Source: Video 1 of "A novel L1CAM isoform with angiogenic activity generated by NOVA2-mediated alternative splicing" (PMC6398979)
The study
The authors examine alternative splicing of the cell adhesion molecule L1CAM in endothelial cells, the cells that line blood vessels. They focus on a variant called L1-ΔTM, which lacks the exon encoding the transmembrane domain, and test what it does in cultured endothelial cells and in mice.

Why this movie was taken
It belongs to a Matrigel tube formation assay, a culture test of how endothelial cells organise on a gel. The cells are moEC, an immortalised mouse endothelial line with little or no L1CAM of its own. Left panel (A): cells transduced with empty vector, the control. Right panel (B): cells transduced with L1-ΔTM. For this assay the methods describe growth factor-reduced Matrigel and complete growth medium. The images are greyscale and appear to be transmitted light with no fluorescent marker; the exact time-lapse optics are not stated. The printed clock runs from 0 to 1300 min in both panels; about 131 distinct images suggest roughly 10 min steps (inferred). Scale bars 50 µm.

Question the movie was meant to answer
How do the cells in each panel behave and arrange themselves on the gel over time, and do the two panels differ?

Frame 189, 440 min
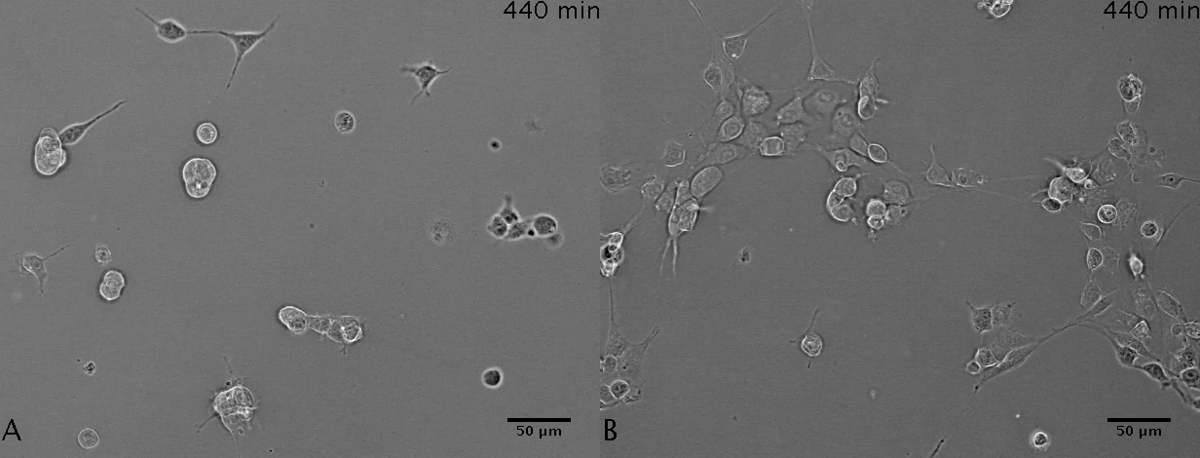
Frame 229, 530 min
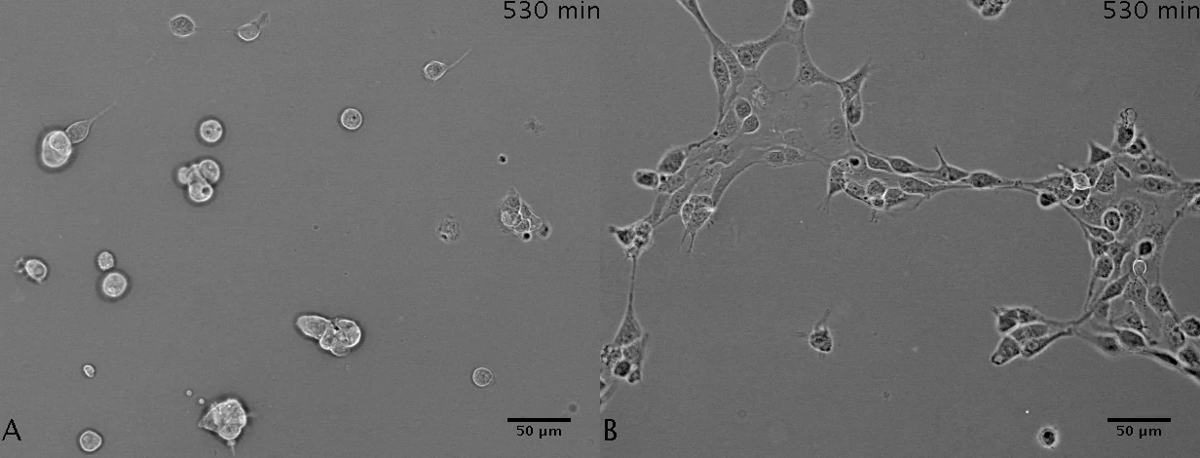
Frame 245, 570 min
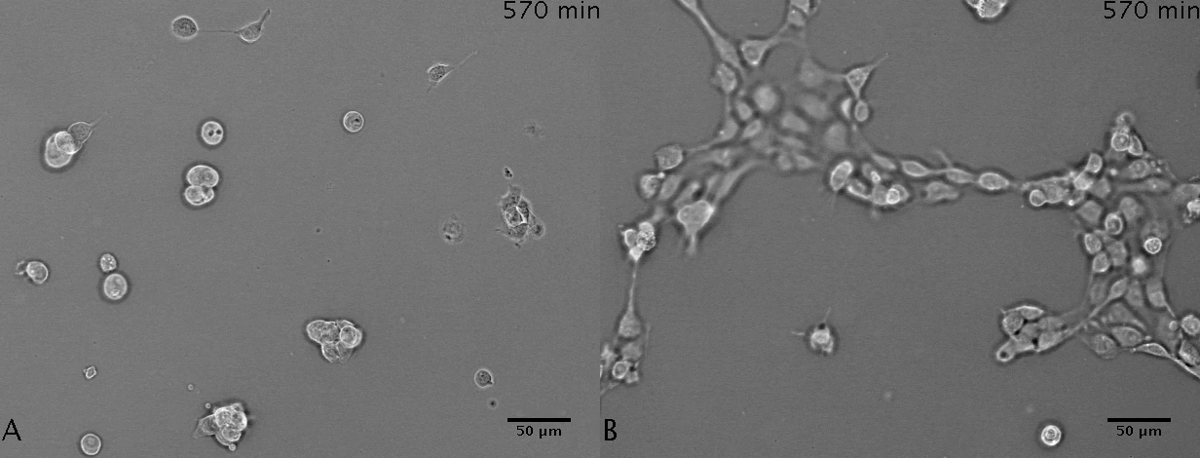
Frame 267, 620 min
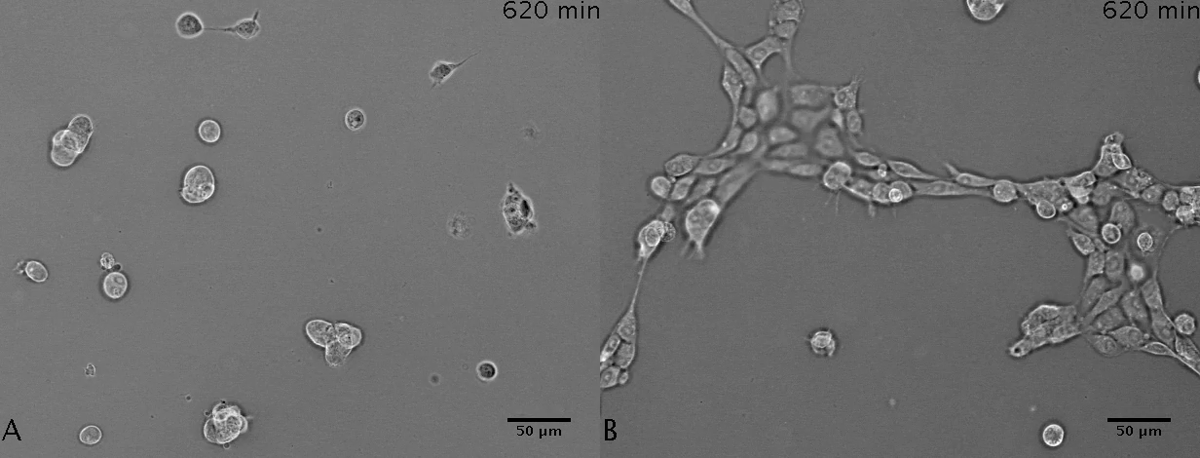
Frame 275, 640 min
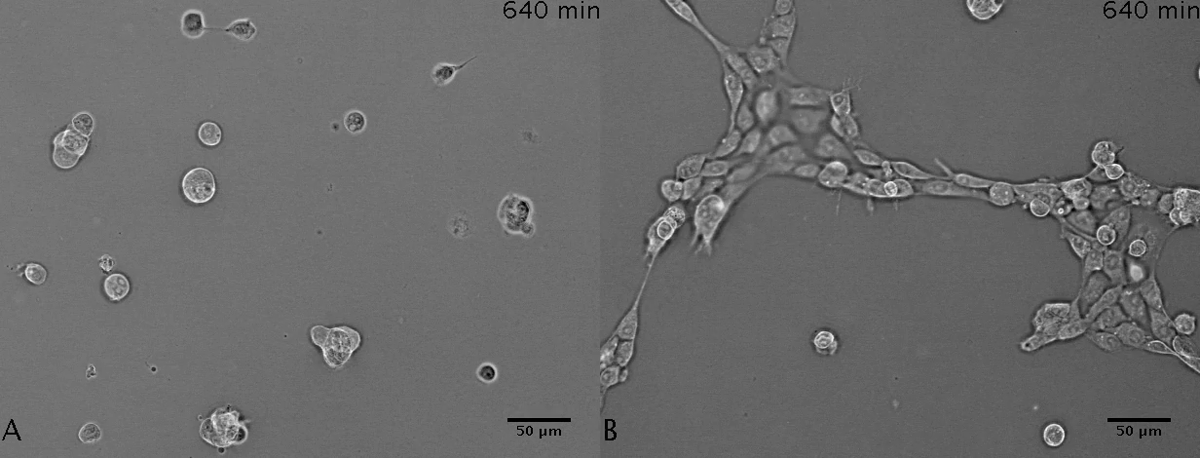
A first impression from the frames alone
Control clumps lose their visible cell boundaries and one shows a round inclusion: possible entosis or other cell-in-cell arrangement, not just compaction. Seen: the lower-central chain becomes a three-lobed clump, then a smooth near-sphere, with a distinct round body inside or over its edge around 1100-1180 min that is much less distinct by 1250 min. The upper-central clump goes from three lobes to two to one, then becomes two-lobed again. Established: in other cells, weak matrix attachment together with cadherin adhesion and Rho/ROCK contractility can drive one cell to invade another (entosis), and inner cells may die or escape. Inference: the control phenotype may include cell internalisation, with the return of two lobes as release or division. The notes treat this only as cohesion exceeding spreading. Simple compaction with cells stacked in depth, a vacuole or a small lumen remain strong alternatives.

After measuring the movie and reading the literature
Control cell clumps round up; engulfment unproven
In one control clump a small round cell at the rim seems to sink in before the clump becomes a smooth ball, but without any depth information the movie fits cells packing and overlapping better than one cell swallowing another, and rules out neither.

The test that would decide this, depth-resolved imaging with membrane and nuclear markers, cannot be run on a transmitted-light movie. What follows concerns one candidate event in one of five control clumps.

Empty-vector endothelial cells spread little and gather into small clumps. The first reader asked whether two clumps merely tighten or whether one cell enters another. The events are largely there. The lower clump forms from about five cells and ends as a near-sphere. A small dark cell protrudes from its right edge; in 7 of 9 time points from 940 to 1020 min one circle, 8.5-10 px in radius, spans its outer and overlapping parts. From 1030 min the best circle is an inner disc, and the cap outside it shrinks and is absent at 1180 min. An isolated cell keeps its contrast, so focus is not the cause. Two corrections: the upper clump began with at least four cells and was already one smooth body at 200-440 min, and the lower clump's internal walls are clear at 650-760 min.

Against internalisation: no pinched neck is seen as the cell crosses the rim. The disc never lies deeper than 0.31 of the clump's width and moves back outward. Its edge is within 2.5 px of the clump's edge in 11 of 11 time points from 1160 to 1260 min. The cap returns at 1190-1210 min and the outline flattens there. An earlier disc in the same clump gave way to ordinary partitions. Disc-like bodies appear by eye in 4 of 5 control clumps, and in two they are later separate lobes, which fits overlap, though release would look the same.

For internalisation: between 1030 and 1150 min the disc does deepen, is 4-8 px from the outermost edge, and no longer shares one outline with the cap. A thin host sheath would be unresolved, and my ring score cannot separate inside from above. I give compaction with overlap about 70%, entry of a living cell 13%, a vacuole or lumen 10%.

The paper uses the video only to show tube formation and does not discuss these clumps (figures). Compaction of loose aggregates is well described. Homotypic cell-in-cell in HUVEC is published, at 5.1% with killed and 0.3% with living partners. This is a modest lead for a two-colour confocal check, not a finding.

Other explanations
1. Entosis or other entry of a living cell, about 13%. For: cap shrinks as a bright-ringed disc appears and deepens (0.10-0.18 to 0.31 of clump width by 1130); rounded, detached cohesive cells are a known setting. Against: no pinched neck at 940-1020; the body returns toward the edge (0.16-0.21 at 1190-1230) and the cap reappears; no crescent host nucleus or single host cell identifiable. HUVEC viable-with-viable cell-in-cell rate was 0.3%.
2. Vacuole or small lumen with an external bleb, about 10%. For: disc smaller than the cap at 1090-1130; clear lobes come and go at 1030-1080. Against: one cell-sized circle in 7 of 9 earlier frames, granular interior.
3. Engulfment of a dying cell, about 5%. For: dark small body; HUVEC took up heat-killed cells at 5.1%. Against: no fragmentation; the body broadens.
4. Focus alone, about 2% for 1080-1300 min (stable single cell). It does matter for the upper clump at 460-520.
5. Upper-clump relobing as division or release. No mitotic figure or separate emerging cell seen; the smaller lobe is granular. Not excluded. A separate isolated body also goes from two-lobed to round between about 1110 and 1260 min, so lobing and re-rounding does not need internalisation.

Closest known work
Nearest: PMC6695441 (opened): homotypic cell-in-cell in 21 normal cell lines including HUVEC, 5.1% with heat-killed and 0.3% with viable partners. Same: endothelial, homotypic. Differs: two-colour dyes, full engulfment and crescent nucleus required, mostly dead targets. Left as new, if proven: a time-lapse of living endothelial entry within a Matrigel clump; that is not shown here.
PMC6361217 (opened): time-lapse of aggregation and compaction in a non-adhesive setting. Same: loose aggregates rounding. Differs: mammary lines, larger aggregates.
PMC9102690 (opened): entosis review; inner cells may live for hours, divide, die or escape (12-18% released). Epithelial.
PMC8534218 (opened): cell-in-cell types look alike and need uniform criteria; entosis described with a vacuole and crescent nucleus; no match for endothelial cells.
PMC5505699 (not opened, listing): mitotic entosis in epithelial cells.

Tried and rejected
Segmented area as a test of internalisation: rejected, since focus jumps change single-cell area by over 60% and neither reading predicts a volume change. Ring detection as proof of an inside position: rejected, since a ring in the piled upper clump at 180 min scores 77, as high as the candidate; it finds a round outline, not depth. The fit locks onto wrong radii in some singles, so only full-coverage fits were used. My first statement that the disc edge stays at the clump edge from 1100 min was too wide: it holds from 1160. Panel B's round body at 1140-1300 min was not reliably fitted and may be blebbing or dying, so it is not used as support.

